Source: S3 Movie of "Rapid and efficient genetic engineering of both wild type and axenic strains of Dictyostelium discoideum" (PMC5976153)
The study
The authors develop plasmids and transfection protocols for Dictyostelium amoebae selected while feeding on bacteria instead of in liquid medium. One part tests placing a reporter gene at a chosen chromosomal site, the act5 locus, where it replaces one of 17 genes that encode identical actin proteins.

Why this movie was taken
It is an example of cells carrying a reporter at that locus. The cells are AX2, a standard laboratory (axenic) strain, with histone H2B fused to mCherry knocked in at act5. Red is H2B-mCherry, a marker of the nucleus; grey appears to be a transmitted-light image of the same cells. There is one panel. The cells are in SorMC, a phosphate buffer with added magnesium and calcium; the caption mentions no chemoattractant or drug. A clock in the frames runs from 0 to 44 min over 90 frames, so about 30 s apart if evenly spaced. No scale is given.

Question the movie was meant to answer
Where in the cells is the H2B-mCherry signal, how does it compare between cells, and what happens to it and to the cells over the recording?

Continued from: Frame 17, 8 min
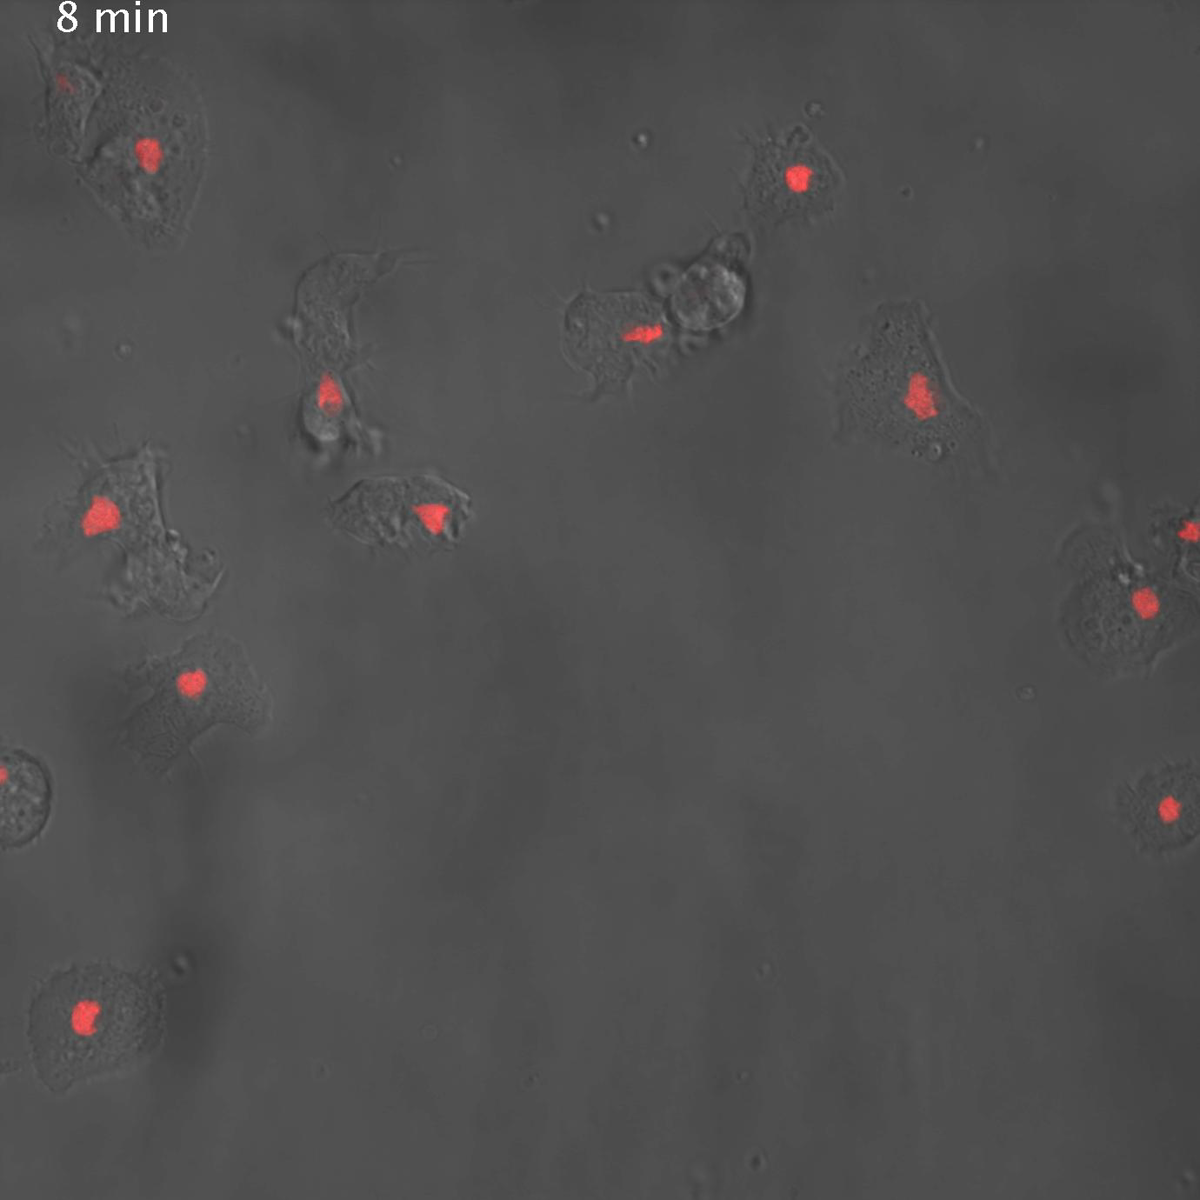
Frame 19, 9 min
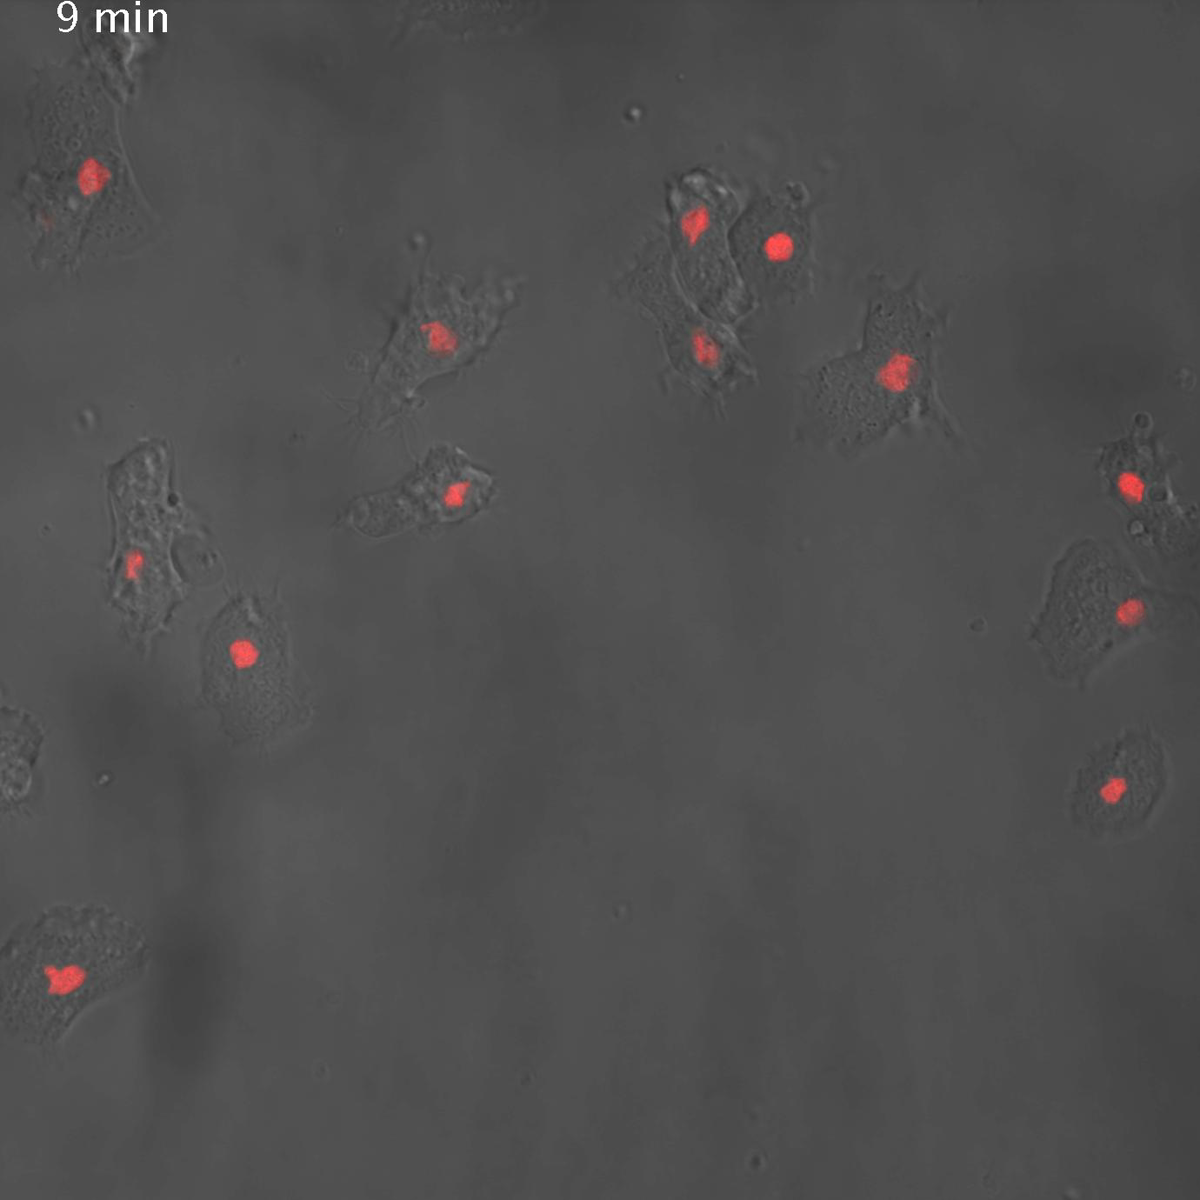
The rounded cell near the center was not dividing, which resolves my earlier doubt. It shows only faint specks of H2B-mCherry midway through, then flattens and elongates with one bright nucleus, so its nucleus had probably sat above the focal plane. Its squeezed neighbour's bar-like nucleus becomes shorter and dimmer as that cell reshapes below it, consistent with elastic recoil. A third cell moves into contact, giving three cells with three nuclei.

To the left, an elongated cell changes its mind: it extends until it touches the cell below, then withdraws, spreads a broad front the opposite way and carries its nucleus along, leaving fine processes at the new rear. The front has probably repolarised, perhaps because of the contact.

Its left neighbour, now elongated with a narrowed nucleus, shows a rounded, cup-like side lobe, possibly a macropinocytic cup, as axenic strains make often; closure is not visible. The cell at the left edge is now only partly inside the field, so its missing nucleus does not indicate reporter loss.

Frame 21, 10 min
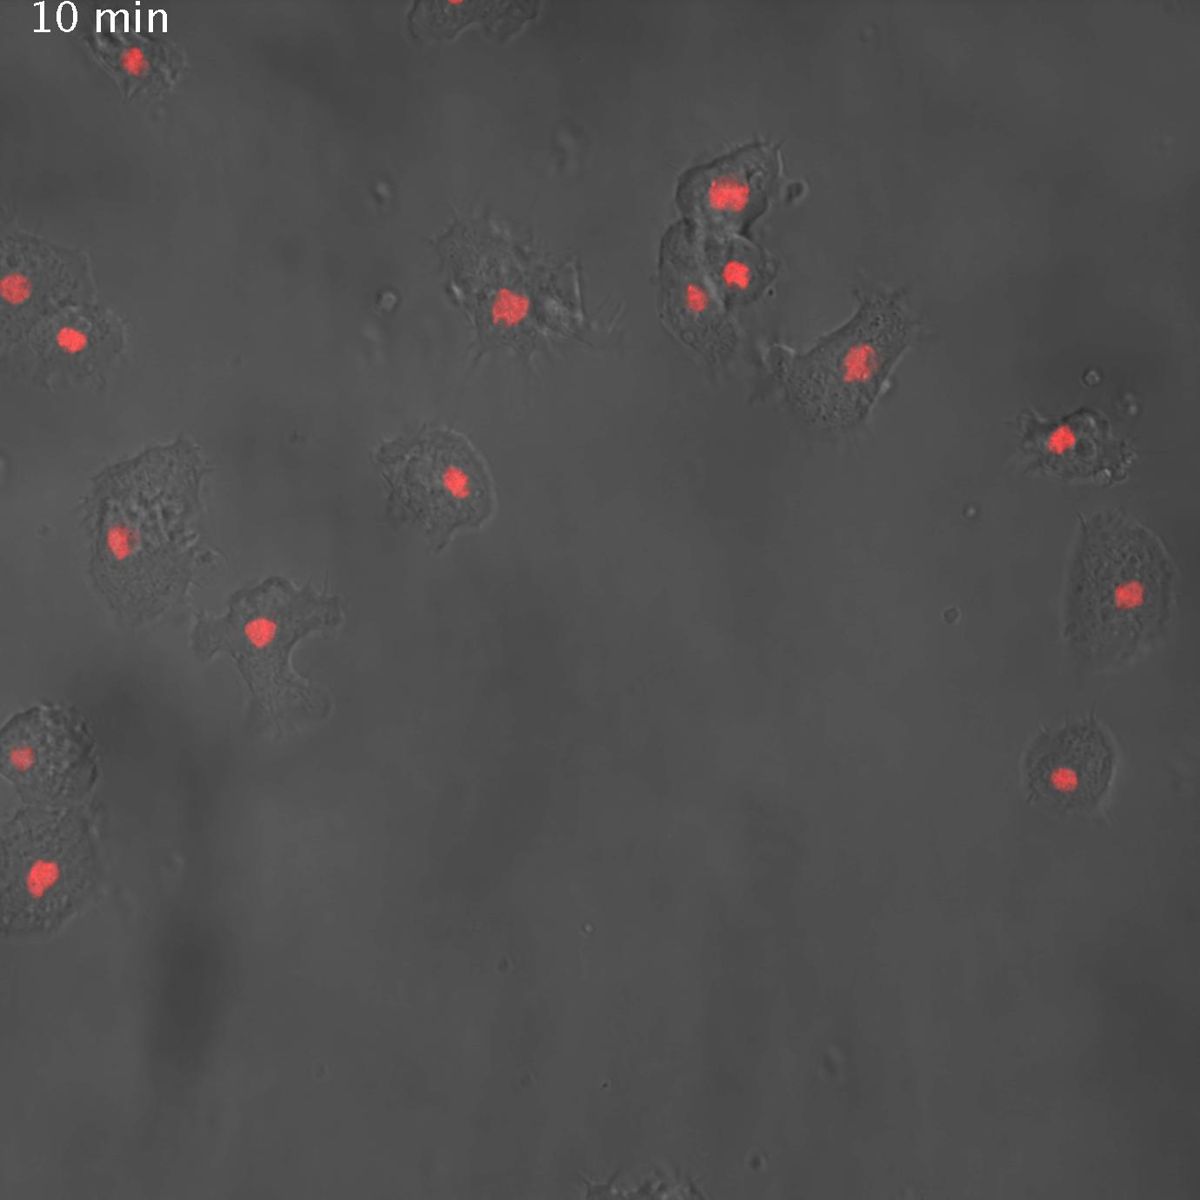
The cells' cortices push nuclei around without losing them. The cell clipped by the left edge crawls back in with an H2B-mCherry nucleus and meets the lower-left cell. In the upper-left cluster the hidden nucleus sharpens from a faint speck to a crescent, then a compact body, while a third appears in the cell above, supporting focus and overlap over reporter loss.

The three-cell group packs together until two nuclei nearly vanish, then loosens to show three again, the uppermost broad and notched. At the right, a nucleus becomes a bar where its cell narrows, then compact as the cell moves on. A bar can suggest a metaphase plate, but with no separation, squeezing is likelier.

The cell beneath the broad left-hand one extends three lobes while its nucleus barely moves, probably rival fronts. The cell to its upper right withdraws its tail, rounds and spreads broadly, probably after myosin II contraction. Contacts still form no streams.

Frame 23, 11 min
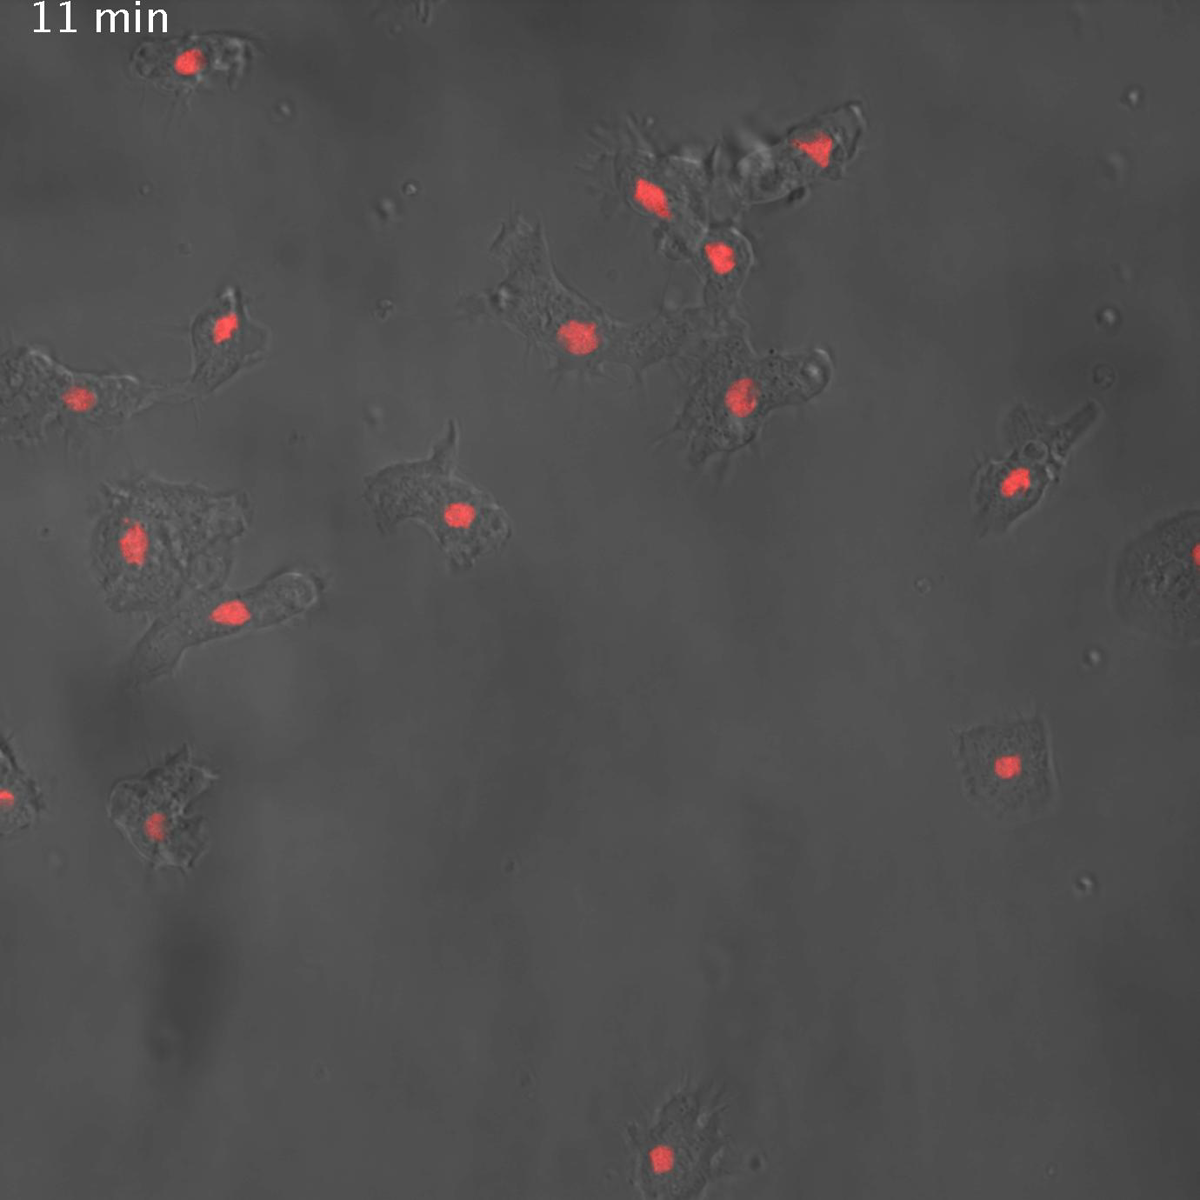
The packed three-cell group breaks apart within about a minute, showing how weakly its contacts constrain motility. The lower-left member crawls up along its neighbours and the uppermost leaves the opposite way, while the third barely moves. The departing uppermost cell's H2B-mCherry shrinks to a crescent, then returns as a bright triangle, again favouring focus and squeezing over division or reporter loss. The broad cell below crawls left and the spiny one extends an arm to meet it. The resulting chain has mixed directions, unlike a stream.

The three-lobed cell narrows to one axis with two opposing ends and a spindle-shaped nucleus, so rivalry between fronts is only partly settled. At the lower left, the touching pair separates, one cell crawling inward and the other outward. The broad right-hand cell advances broadside out of view, clipping its nucleus.

Well-spread cells have larger, paler nuclei, probably flattened, so brightness differences need not mean unequal expression.

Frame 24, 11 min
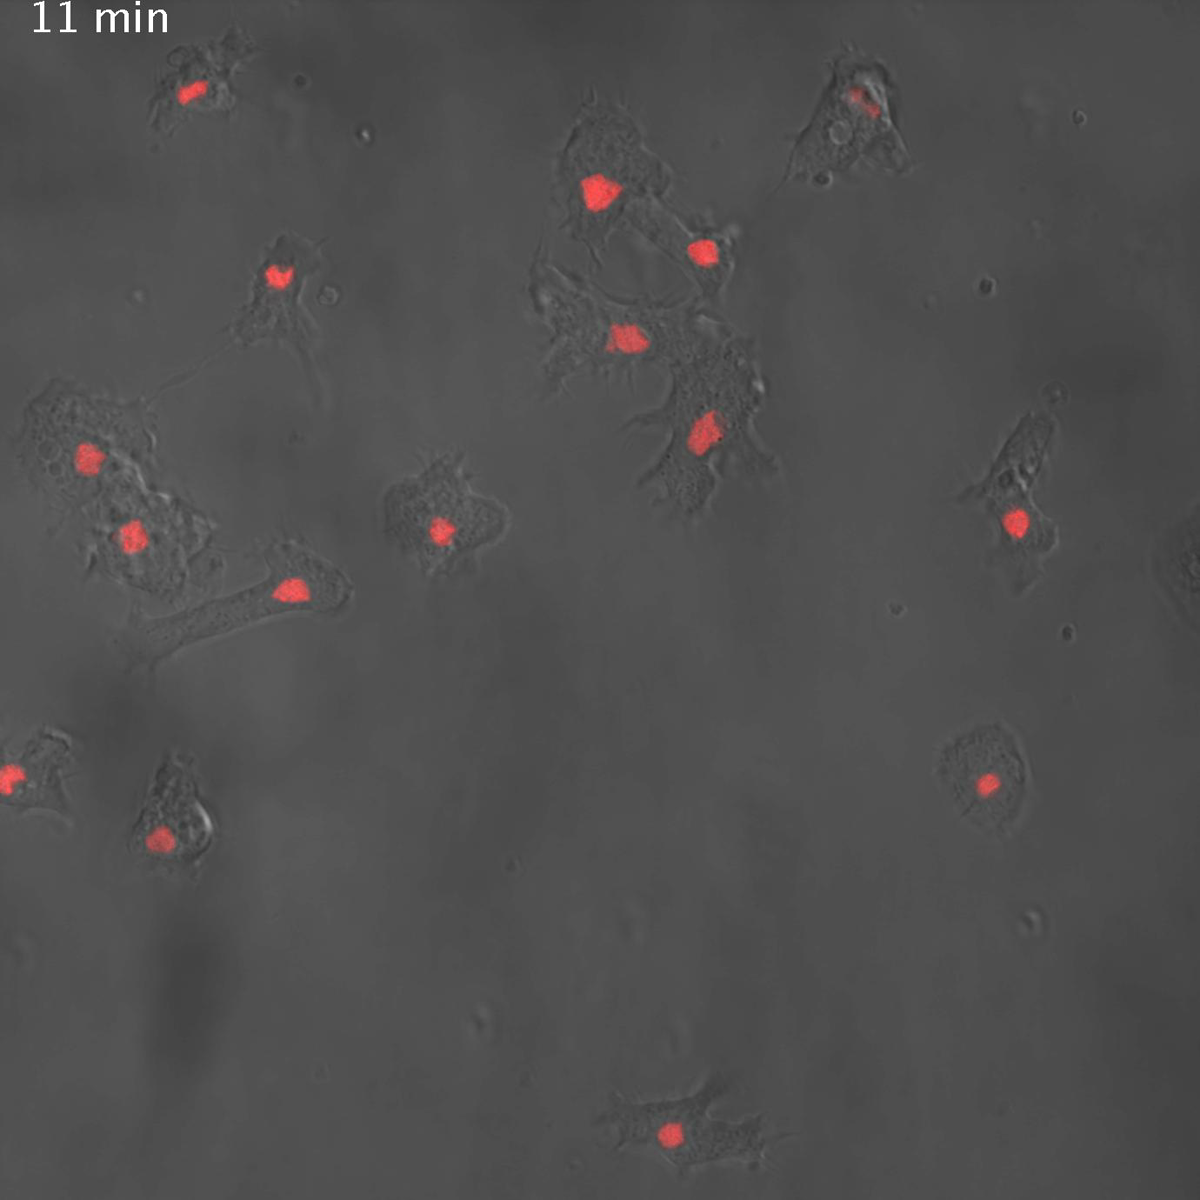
The elongated lower-left cell settles its rivalry between fronts: its right end broadens and takes the nucleus, while the opposite arm thins into a tail. Probably that front now dominates actin assembly and myosin II retracts the rear. To its right, another cell withdraws its spike and spreads into several lobes with little travel, as if between polarities.

Adhesion slows separation without preventing it. The cell at upper left crawls about one body length from its left neighbour, trailing long thin strands, probably retraction fibres, and its nucleus sits near the front with a notch, perhaps a nucleolus. The left neighbour turns down against the broad cell below. The central chain now encloses an open space, still without stream-like order.

The departing uppermost cell's H2B-mCherry fades again, favouring focus. A bar-shaped nucleus in the contracted top-left cell is probably squeezed, though metaphase is not excluded. The cell I described as crawling outward at the left edge has turned back.

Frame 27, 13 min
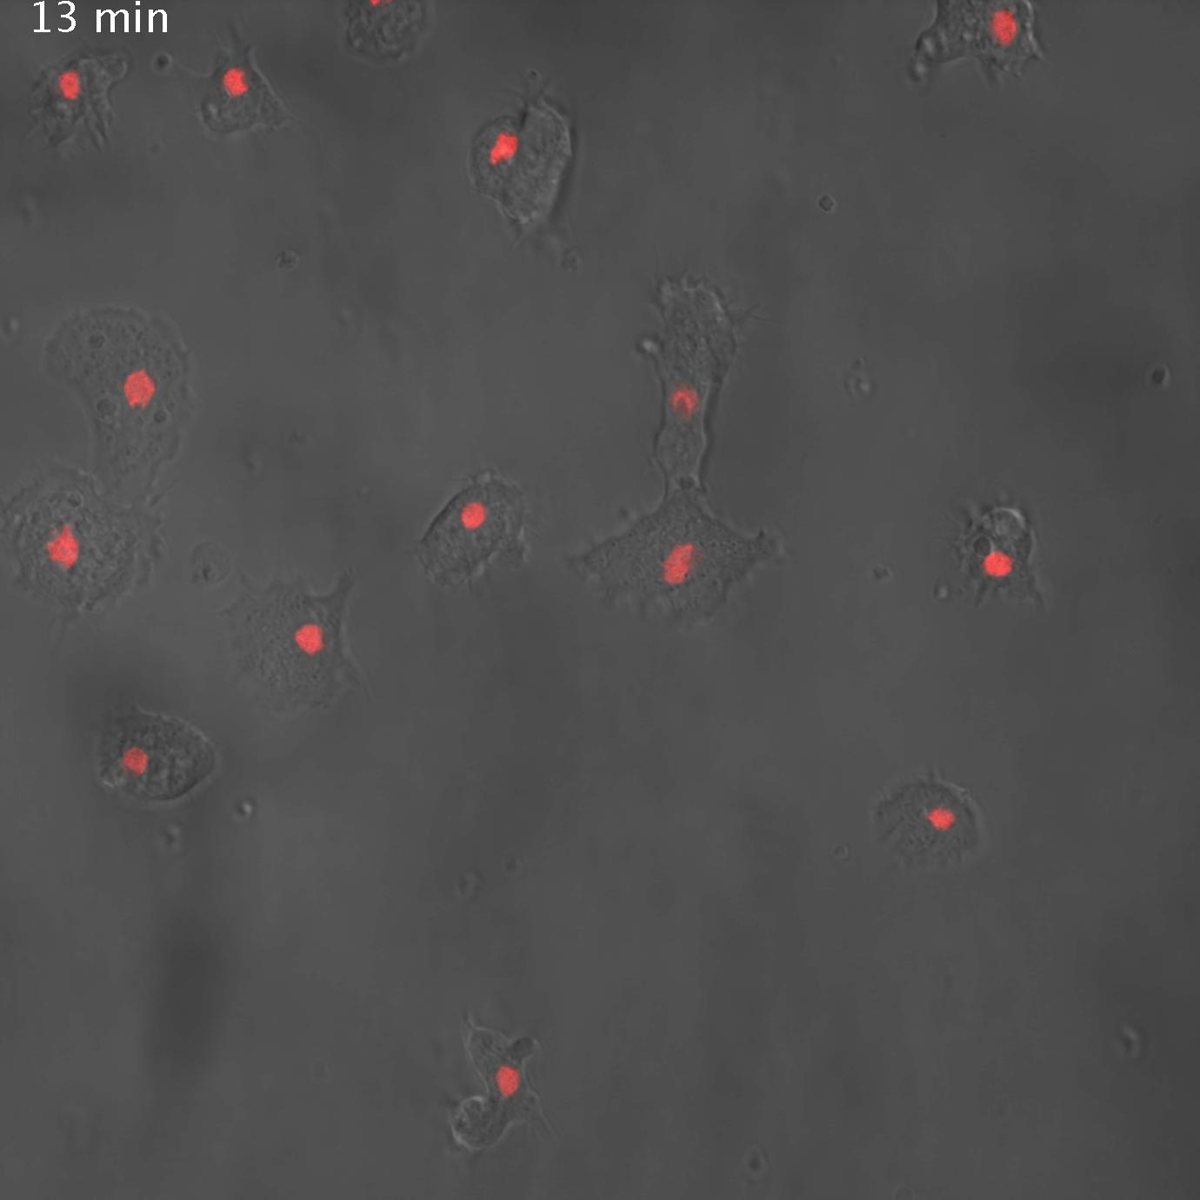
The cells pull their chain apart, and contact again redirects crawling instead of organising it. One upper member crawls left onto its neighbour until their two nuclei nearly touch; they came from separate cells, so this is not division. Only one nucleus is clear in the creased, two-lobed body that remains, so the other is probably hidden. The spiny cell becomes a column, broad end pointing away from its neighbour below, joined only by a narrow waist, unlike a stream. Its H2B-mCherry fades, then returns as a horseshoe, probably chromatin around a nucleolus or a tilted nucleus.

The elongated lower-left cell retracts its tail as expected, touches the cell ahead, then withdraws and spreads broadly the other way, so its winning front was quickly replaced. The bar-shaped top-left nucleus is again single and compact, arguing against metaphase, and the faded nucleus at upper right is bright again. The bottom cell crawls left, bearing a rounded, possibly macropinocytic lobe.

